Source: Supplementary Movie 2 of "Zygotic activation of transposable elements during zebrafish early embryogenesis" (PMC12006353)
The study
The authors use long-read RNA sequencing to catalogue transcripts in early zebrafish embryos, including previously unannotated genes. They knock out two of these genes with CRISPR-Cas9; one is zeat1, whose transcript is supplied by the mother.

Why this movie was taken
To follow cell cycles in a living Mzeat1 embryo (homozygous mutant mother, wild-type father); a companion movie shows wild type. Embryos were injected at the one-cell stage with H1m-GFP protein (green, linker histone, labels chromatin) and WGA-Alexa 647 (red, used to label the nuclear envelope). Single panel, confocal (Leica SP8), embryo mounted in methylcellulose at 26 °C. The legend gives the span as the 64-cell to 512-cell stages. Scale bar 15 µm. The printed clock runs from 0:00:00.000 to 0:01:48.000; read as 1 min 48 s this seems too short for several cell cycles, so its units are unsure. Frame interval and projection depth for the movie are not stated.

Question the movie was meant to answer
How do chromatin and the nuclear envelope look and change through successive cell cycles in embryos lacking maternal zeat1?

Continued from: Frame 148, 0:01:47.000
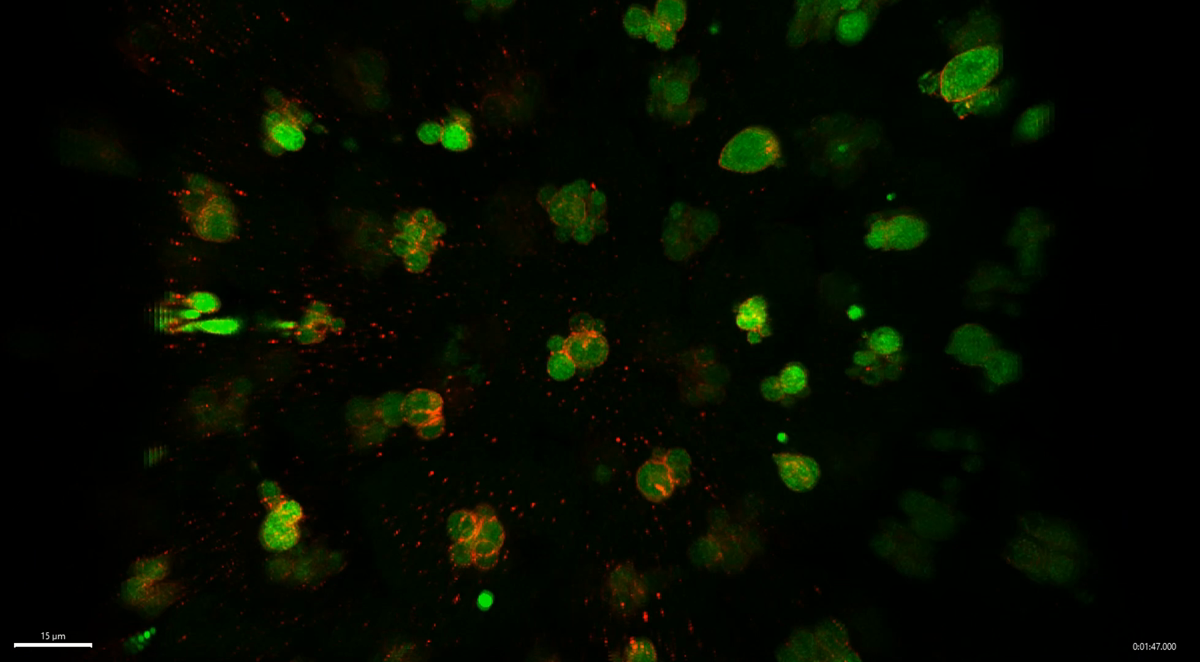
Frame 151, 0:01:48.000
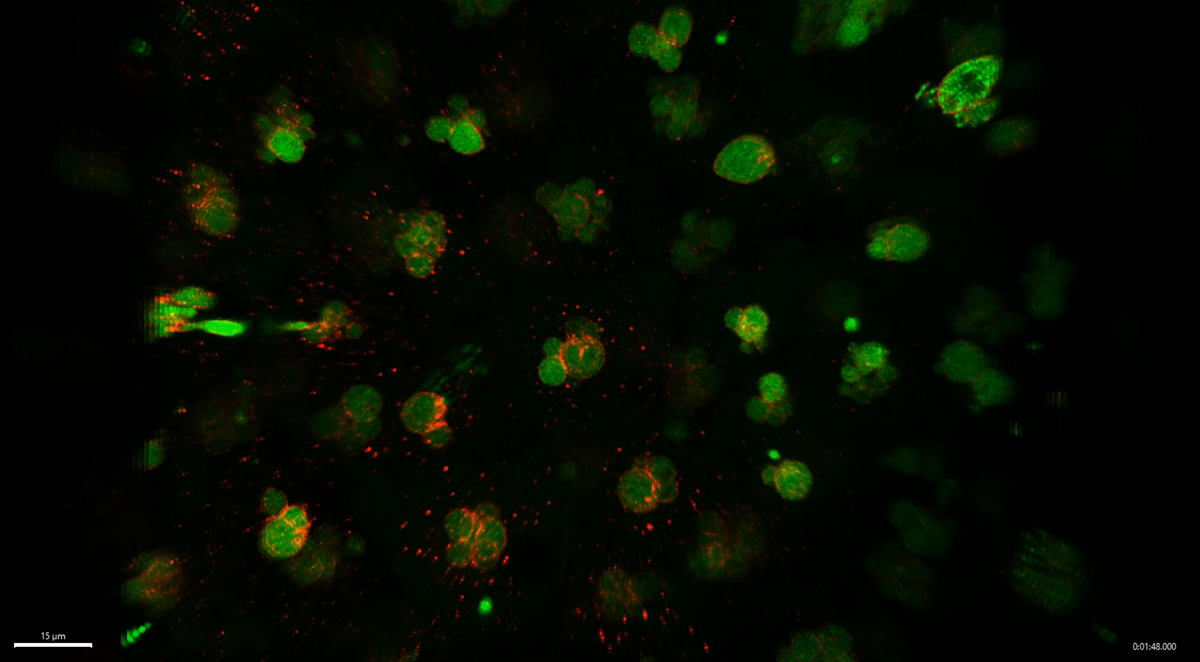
The last visible nucleus to wait is only now preparing for mitosis, while its neighbours have already completed one. The large oval nucleus in the upper-right corner stayed in interphase from 1:36 to 1:47 as the cells around it went through the fifth mitosis, so it is entering its fifth and not a sixth. Its smooth H1m has resolved within one clock unit into clumps and strands concentrated near the WGA rim, so condensation again precedes full envelope breakdown. The small lobes beside it condensed too, which fits a shared cytoplasmic Cdk1 signal acting on separate chromatin compartments. At about 15 µm against roughly 10 µm for most nuclei, it may have kept growing through its long interphase or hold extra chromatin; either a slow cycle or a missed mitosis would fit.

Most neighbours remain in interphase, their WGA-partitioned karyomeres still rounding. In the far-left pair, a tapered, condensed H1m piece from the left group points at the tail of the right one, with only faint H1m between them, consistent with a bridge parting.

The upper right-hand and bottom-central bodies stay compact and WGA-poor, while the one off the lower-right nucleus has moved up against it. As the movie ends, most nuclei are still clusters of lobes, whereas wild-type nuclei in the companion movie are smooth ovals.

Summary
Early blastomeres divide on maternal supplies: each mitosis dismantles the nuclear envelope, then chromosomes regain membrane as karyomeres that should fuse into one nucleus. Here they mostly pack into lobed clusters with WGA partitions that persist to the next mitosis. I followed five mitoses (WGA lowest at 1:10, 1:18, 1:25, 1:33 and 1:42), seven to nine clock units apart; at two to three minutes per unit these are near-normal cycles. Five exceed the three divisions between 64 and 512 cells, so the staging is uncertain. Nuclei became smaller and more numerous.

Each cycle, H1m condensed before WGA rims and cytoplasmic puncta disappeared, and WGA returned during anaphase. Micronucleus-like bodies present at 0:00 stayed off the plates at 1:10, chromosomes lay off plates from 1:17, and strands or beaded links joined sets from 1:18. Many strays later became rimmed lobes; others stayed compact. Cells drifted apart until one large nucleus stayed in interphase from 1:36 to 1:47 while its neighbours divided, condensing only at 1:48.

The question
In this Mzeat1 embryo the envelope breaks down and reforms each cycle, but karyomeres fail to merge into smooth nuclei. Interphase outlines stayed lobed (area over convex-hull area typically 0.85–0.92), whereas well-focused wild-type nuclei were smooth ovals (about 0.95–0.98) within three to four units of anaphase. Forming karyomeres is normal; failing to fuse them is the difference. It resembles brambleberry mutants, which lack a maternal protein needed for karyomere fusion and have multiple micronuclei (PMC7179931). Off-plate chromosomes, long bridges and compact bodies recur here but are nearly absent from wild type, where I saw one small speck between sets. With one embryo of each kind, and possible injection or light damage, the comparison supports a zeat1 effect without proving it, and cannot say whether poor fusion causes the segregation errors.

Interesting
First, WGA usually reached poleward chromatin before midzone chromatin (1:35–1:36, 1:45–1:46), and late bodies often gained it afterwards. A midzone signal such as Aurora B may delay pore assembly (PMC7289584). I am fairly sure of the delay, not its cause; image nucleoporins and microtubules, and inhibit Aurora B after anaphase.

Second, compact bodies repeatedly stayed off spindles (1:10, 1:41–1:43), then clustered back onto nuclei. In human cells, chromatids from micronuclei often lack proper kinetochores (PMC6051344), so unfused karyomeres could feed later errors. Exclusion is clear, the cause a guess. Label kinetochores and replicating DNA, and test fusion with photoactivated nuclear protein.

Third, the far-left cell showed no sister set in the third mitosis and rebuilt one nucleus with about 1.7 times its neighbours' H1m (1:28). It next formed a plate with many strays and a long bridge that may have persisted into the fifth mitosis. Failed segregation, giving extra chromosomes and perhaps extra centrosomes, would explain this; a sister at another depth would not. Image centrosomes, tubulin and membranes through the full depth.

Fourth, cytoplasmic WGA puncta were several times more numerous than in wild type although nuclear WGA was similar. Nucleoporin stores may be used less well when envelopes fail to fuse, but depth or dose could differ; count labelled annulate lamellae in matched embryos.

